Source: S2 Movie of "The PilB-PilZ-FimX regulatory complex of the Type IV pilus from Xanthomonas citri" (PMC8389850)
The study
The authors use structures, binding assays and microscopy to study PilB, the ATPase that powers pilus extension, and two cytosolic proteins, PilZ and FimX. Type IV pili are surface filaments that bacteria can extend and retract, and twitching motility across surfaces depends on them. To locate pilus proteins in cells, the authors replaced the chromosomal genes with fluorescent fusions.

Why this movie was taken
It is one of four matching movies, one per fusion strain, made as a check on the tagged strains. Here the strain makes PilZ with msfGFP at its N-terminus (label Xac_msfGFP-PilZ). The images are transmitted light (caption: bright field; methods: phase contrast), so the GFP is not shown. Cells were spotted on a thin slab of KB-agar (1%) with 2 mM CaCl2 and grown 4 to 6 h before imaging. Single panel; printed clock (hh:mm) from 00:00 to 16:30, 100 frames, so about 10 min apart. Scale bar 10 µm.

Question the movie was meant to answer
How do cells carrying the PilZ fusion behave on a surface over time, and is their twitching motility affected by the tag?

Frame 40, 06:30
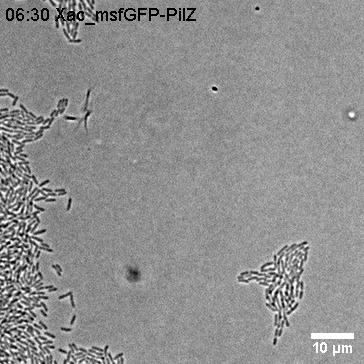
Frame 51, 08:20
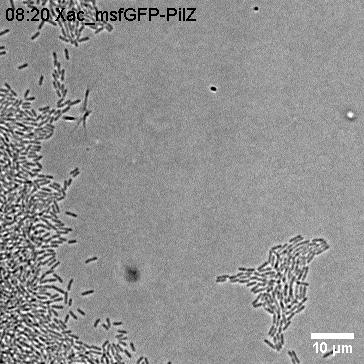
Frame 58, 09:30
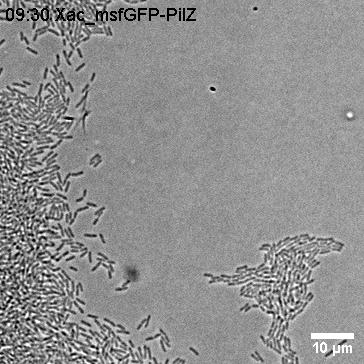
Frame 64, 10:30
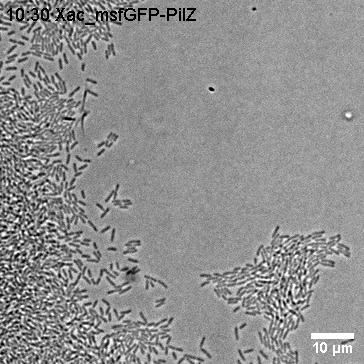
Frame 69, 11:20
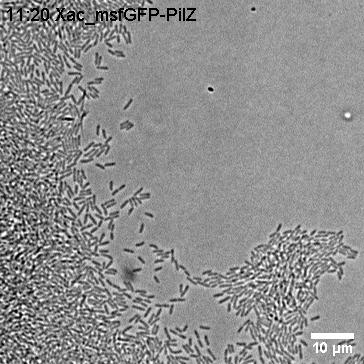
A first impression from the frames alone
Three neighbouring groups on the same agar start shedding cells hours apart. Seen: the large main front sheds lone rods from about 05:40. The top colony first has loose rods beside it at about 07:30-08:20, though some may come from the upper file. The small isolated family stays cohesive until about 11:10-11:30, long after incoming cells touched its lower tip. They share strain, agar and age on the slab, so elapsed time alone cannot set the onset. Inference: local population size, a diffusible signal (quorum sensing in Xanthomonas is known), surfactant or wetness could set a threshold. The top and main groups are cut by the field edge, so their sizes are unknown.

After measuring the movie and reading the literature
Small bacterial colony sheds cells hours later
In one field of view, a large front of Xanthomonas citri began releasing loose cells at about 5 h 40 min, while one small isolated colony stayed almost entirely together until moving cells had reached it about five hours later, so time on the slab alone does not set when cells leave, but the cause is untested.

Rod-shaped Xanthomonas citri cells on agar first grow as cohesive groups, and later edge cells leave by twitching. Do three groups in one field start hours apart, and why? The tests that would settle the cause (many families of known size, signal mutants, altered moisture) cannot be run on these files, so cause stays untested.

The timing contrast is real, with corrections. The main front released its first lone rod at 05:40 and had loose objects in at least 24 of the next 26 frames under five detector settings. The top colony freed a pair at 07:20, just below its own tip. The isolated family had one clear detached object in those 26 frames, a pair that left its arm narrowly and rejoined. It loosened from about 10:40-10:50, first on the side facing incoming rods. Rods seen on its far side at 11:20-11:30 may not all be its own. It therefore has no clean onset, only a bound: no sustained shedding before contact.

Edge length does not explain this, since the family's outline (about 92 um) was as long as the front (about 74 um). Edge movement agrees: the main front crossed a correlation of 0.8 near 6.7 h and the family near 10.5 h, both gradually.

Several results count against a simple size rule. Along the main front itself, onset differs by two to three hours between the lower and upper stretches. In other movies a group of about 183 visible cells already sheds at the first frame, while one of about 246 does not clearly do so. The top colony shed with about 34 visible cells, although it is cut off by the field. Only the PilB movie has a comparable small family; it lagged more weakly and was soon touched.

The best-supported reading remains a lag that depends on local group size or density (about 0.4), ahead of patchy agar conditions (about 0.25) and contact with motile cells (about 0.2). This is inference; nothing here tests quorum sensing.

The paper uses the movie only to say that tagged strains twitch normally. S11A prints the same field, where the contrast is visible but not discussed. The nearest opened paper reports a density-dependent lag in Myxococcus colony expansion, attributed to polymer reaching a threshold. What is left as new is small: neighbouring groups of X. citri in one view differing by hours, based on one complete family and a weaker second. A wide field with many whole families would decide it.

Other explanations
1. Local differences in the agar surface or distance from the spot edge (about 0.25). For: onset varies by hours along the main front itself; one field cannot separate position from size. Against: the family sits at the same height as the earliest-shedding stretch; a small family also lags in S3.
2. Contact or invasion by motile cells triggers the family's loosening (about 0.2). For: loosening starts at 10:40-10:50 on the flank facing incoming rods. Against: bridging at 08:40 did not loosen it at once; does not explain the main front's onset.
3. Founder or lineage state, e.g. low piliation (about 0.1). Neither supported nor excluded; GFP is not shown.
4. Fewer edge cells, hence fewer chances (about 0.04). Against: hull as long as the front.
5. Segmentation, drift or focus artefact (about 0.01 for the main contrast). Raw frames agree and the detector finds known rods in the same frames.

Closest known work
Nearest, opened by passages: PMC4928896, Myxococcus xanthus pilus-driven colony expansion has a lag whose length depends on initial cell density, attributed to EPS reaching a threshold. Same: lower density starts later on agar. Differs: species, whole-colony scale, and movement that needs neighbours. Left as new: side-by-side groups of X. citri in one field differing by hours, resting on one complete family plus a weaker second.
PMC6337780 (opened by passages): DSF signalling in X. citri affects motility and chemotaxis genes; no twitching onset in the passages returned.
PMC11868832 (opened by passages): P. aeruginosa pilus mutants, microcolony formation and colony edge; no onset against group size in the passages returned.
Abstract only: PMC5385500, pilus activity rises progressively after surface arrival; PMC11423576, surface hydrophilicity promotes twitching; PMC6591275, Lysobacter DSF and surface motility.

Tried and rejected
First loose-cell detectors gave many false hits from uneven illumination and noise; replaced by flat-fielding plus a darkness criterion (a check crashed), then varied over five settings. Equal-hazard-per-edge null rejected. Sharp switch at 05:40 rejected: edge motion falls gradually. One fixed cell number across movies not supported. Synchronous onset within the main front rejected. Side-resolved motion in the family too noisy. The top colony could not be measured for edge motion before about 8.7 h. The debris drift tracker failed; a local shift search was used instead. Eight literature searches found no report of this in Xanthomonas.

